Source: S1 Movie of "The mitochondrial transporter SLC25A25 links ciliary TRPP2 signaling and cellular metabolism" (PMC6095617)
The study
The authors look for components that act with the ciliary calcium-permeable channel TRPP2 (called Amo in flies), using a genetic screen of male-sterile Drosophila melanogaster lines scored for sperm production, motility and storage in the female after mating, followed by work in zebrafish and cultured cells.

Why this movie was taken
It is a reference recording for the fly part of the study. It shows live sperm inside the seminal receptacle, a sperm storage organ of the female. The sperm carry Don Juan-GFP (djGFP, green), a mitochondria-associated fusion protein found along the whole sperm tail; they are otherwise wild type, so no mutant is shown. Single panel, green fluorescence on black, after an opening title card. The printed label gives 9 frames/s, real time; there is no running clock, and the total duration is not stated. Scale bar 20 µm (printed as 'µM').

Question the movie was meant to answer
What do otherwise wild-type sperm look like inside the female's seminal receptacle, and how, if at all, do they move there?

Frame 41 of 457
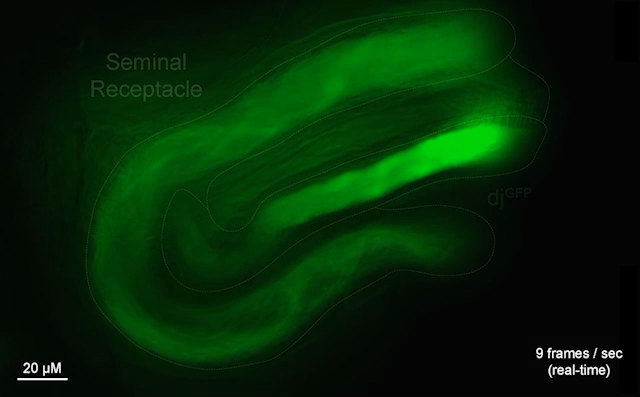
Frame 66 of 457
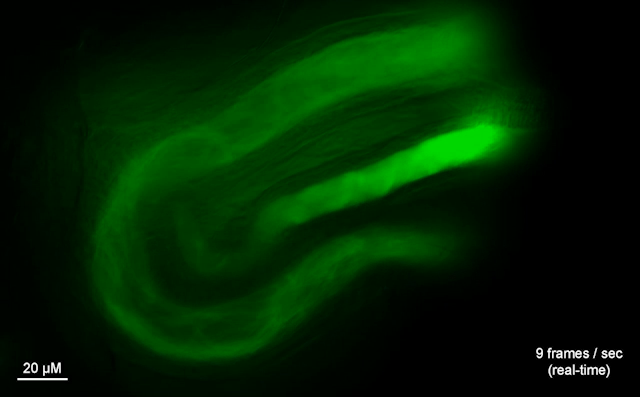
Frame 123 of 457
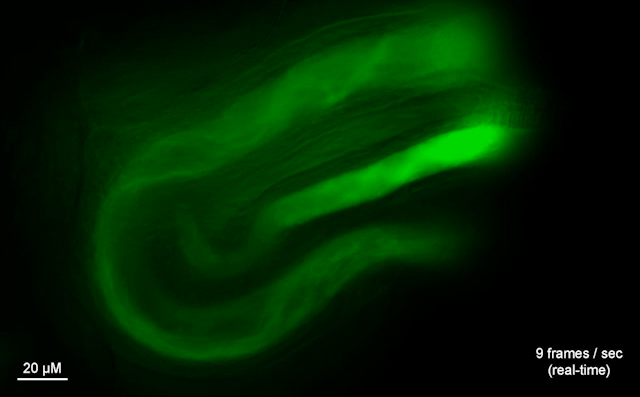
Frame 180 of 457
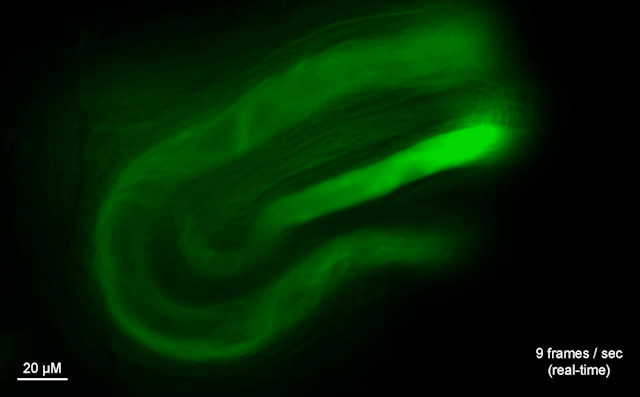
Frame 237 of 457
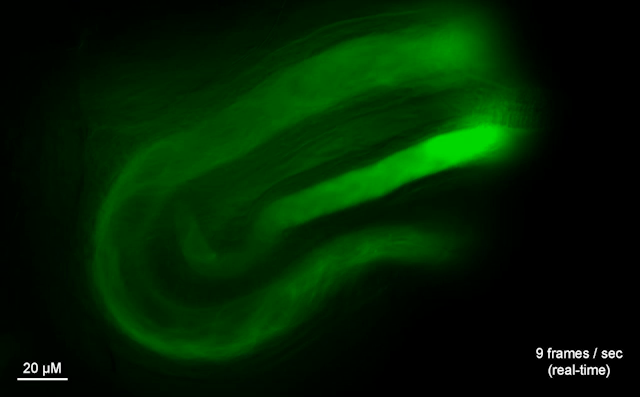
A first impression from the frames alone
Stored sperm share slow bending waves that travel along a mass that stays in place. Seen in the frames: folds of djGFP-labelled tails keep recognisable shapes over many frames and travel at roughly 8-18 µm/s. At the inner bend they recur every 1.2-2 s, while the bundle end and limb outlines barely move. Known: the fastest freed tails beat at about 12-13 Hz (PMC9915733). Inferred: packed flagella couple into a collective mode far slower than one tail's beat, or express the slow part of a double wave. Such a wave could stir the lumen or hold sperm in place without moving them out. The background asks only whether sperm move, so an ordered, persistent wave goes beyond it.

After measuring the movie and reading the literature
Slow one-way ripples run through stored fly sperm
In one female fly's sperm-storage tube, folds in the packed sperm tails travel along the tube at roughly 6-12 micrometres per second, always the same way in one dense stretch and mostly the same way in another, while the tube wall stays still; whether the sperm travel with the folds cannot be told from this movie.

A fruit fly female keeps sperm packed side by side in a coiled tube, the seminal receptacle. The first reader saw folds in the labelled tails travelling slowly along it and proposed a collective bending wave in a mass that stays put.

First, what cannot be decided. Showing a wave rather than transport needs a few differently labelled sperm; showing it is slower than one tail's beat needs fast recording; calling it general needs more females. This movie offers none of these. The one test available, comparing the speed of short and long features, found them nearly equal, which a pattern carried with the sperm would also give.

The moving folds themselves are real. In the bright narrow bundle 338 of 338 measurable blocks move the same way, at about 9-11 µm/s. In the upper limb 450 of 499 do, at about 6-9 µm/s. Shuffling the frames abolishes the match and reversing time reverses the bundle's direction. The wall moves by at most 0.06 µm, so neither muscle contraction nor drift carries the folds. Aliasing of a 12-13 Hz beat is unlikely, since it should fold to 3-4 Hz, where almost no power lies.

The order is less complete than claimed. In the outer bend 140 blocks go one way and 79 the other; in the lower limb, 132 and 160. A rhythm of 1.3-1.9 s exists in the inner hook and bundle, but the upper limb changes over 7-11 s. Upper-limb blocks starting at frames 64 and 87 include fast reversals, when a ring opens. Bundle features lose their shape within about a second even when followed: short packets, not a steady wave.

Favouring waves, brightness falls only slightly although 46 s at 8 µm/s would move material about 360 µm, and each sperm is nearly as long as the 2 mm organ (sperm length from general knowledge). Favouring movement of sperm, single sperm are known to swim tail first here, and a weak return stream would escape my measurement. I put propagating bends at about 55% and sliding or circulation at about 33%.

The source paper uses the movie as an illustration and I found no motion measurement in it; its still shows aligned tails. The nearest paper opened, PMC3098850, tracks single sperm. What is left as new is the measured shared folds in one female. Yang and Lu 2011 was not available. Collective flagellar motion is a known kind of behaviour, so interest is moderate.

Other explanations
1. Sliding or circulation of sperm, with return in other planes: about 33%. For: wavelength-independent speed; rings and a reversed front in the upper limb; single sperm swim tail first in this organ; 5-18% reverse-going power in the bundle, which may be noise or a weak return stream. Adding an artificial counterstream of 15, 30 or 50% amplitude lowers the directional share only from 0.86 to 0.83, 0.79 and 0.70, so a weak one would be missed. Against: steady brightness; sperm length against organ length; no bundle block dominated by opposite movement (0 of 338). A mixture with waves is plausible.
2. Aliasing of a 12-13 Hz beat: about 5%. It should fold to 3-4 Hz; only 0.2-0.7% of temporal power lies above 3 Hz, and frame-to-frame autocorrelation is about 0.9. A beat locked near a multiple of 9 Hz is not fully excluded.
3. Muscle contraction, drift or focus change: about 3%. Wall motion at most 0.06 µm in one wall region.
4. Compression or display artefact: about 2%. Keyframe jumps do not make slanted tracks. The clipped bundle tip (s above about 185 px) is uninformative.
5. Effect of dissection or light on the sperm: about 2% as sole cause; cannot be tested, and time after mating is not stated.

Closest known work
NEAREST OPENED: PMC3098850 (passages). Same group, same djGFP label, live receptacle: 220 of 222 sperm swam tail first; Videos S1 and S3 show sperm in the receptacle (not viewed). Left as new: measured speed, direction and recurrence of folds shared by the stored mass; none appears in the passages read.
PMC9915733 and PMC10786823 (opened in passages): fastest free tails beat at 12.3-13.1 Hz; in the male seminal vesicle packed heads stop while tails keep beating, with mass movement from organ contractions. Closest precedent for beating in place, in another organ.
PMC10847118 (opened in passages): 2 mm receptacle, narrow proximal and wide distal lumen, heads pointing proximally; no motion.
PMC11418169 (opened in passages): says sperm in female stores have reduced or no motility.
Not opened: PMC5908526 (model of collective sperm motion), PMC13031697 (synchronised flagella in sperm bundles), PMC4528573 (metachronal waves in Volvox).
Yang and Lu 2011, Biol Reprod, cited by PMC10786823, was not found in the open collection; from memory it describes parallel entry and arc-line and helical waves in the fly tract and may contain part of this.

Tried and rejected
Whole-bundle bending: edges move 0.1-0.3 µm and are not consistently correlated. Speed against wavelength: nearly constant from 8 to 31 µm, so it does not separate wave from carried pattern; slowing below about 5 µm is in the noise range. Wall region as a no-signal control for spectra: failed through stray light; displacement used instead. Automatic tracking of the reversed loop front: failed, it locked onto other features, so the front's speed rests on block speeds and the kymograph. Counterstream sensitivity: a weak return stream would be missed. Frame-difference autocorrelation: uninformative. Ten literature searches gave no wave measurement in stored fly sperm.

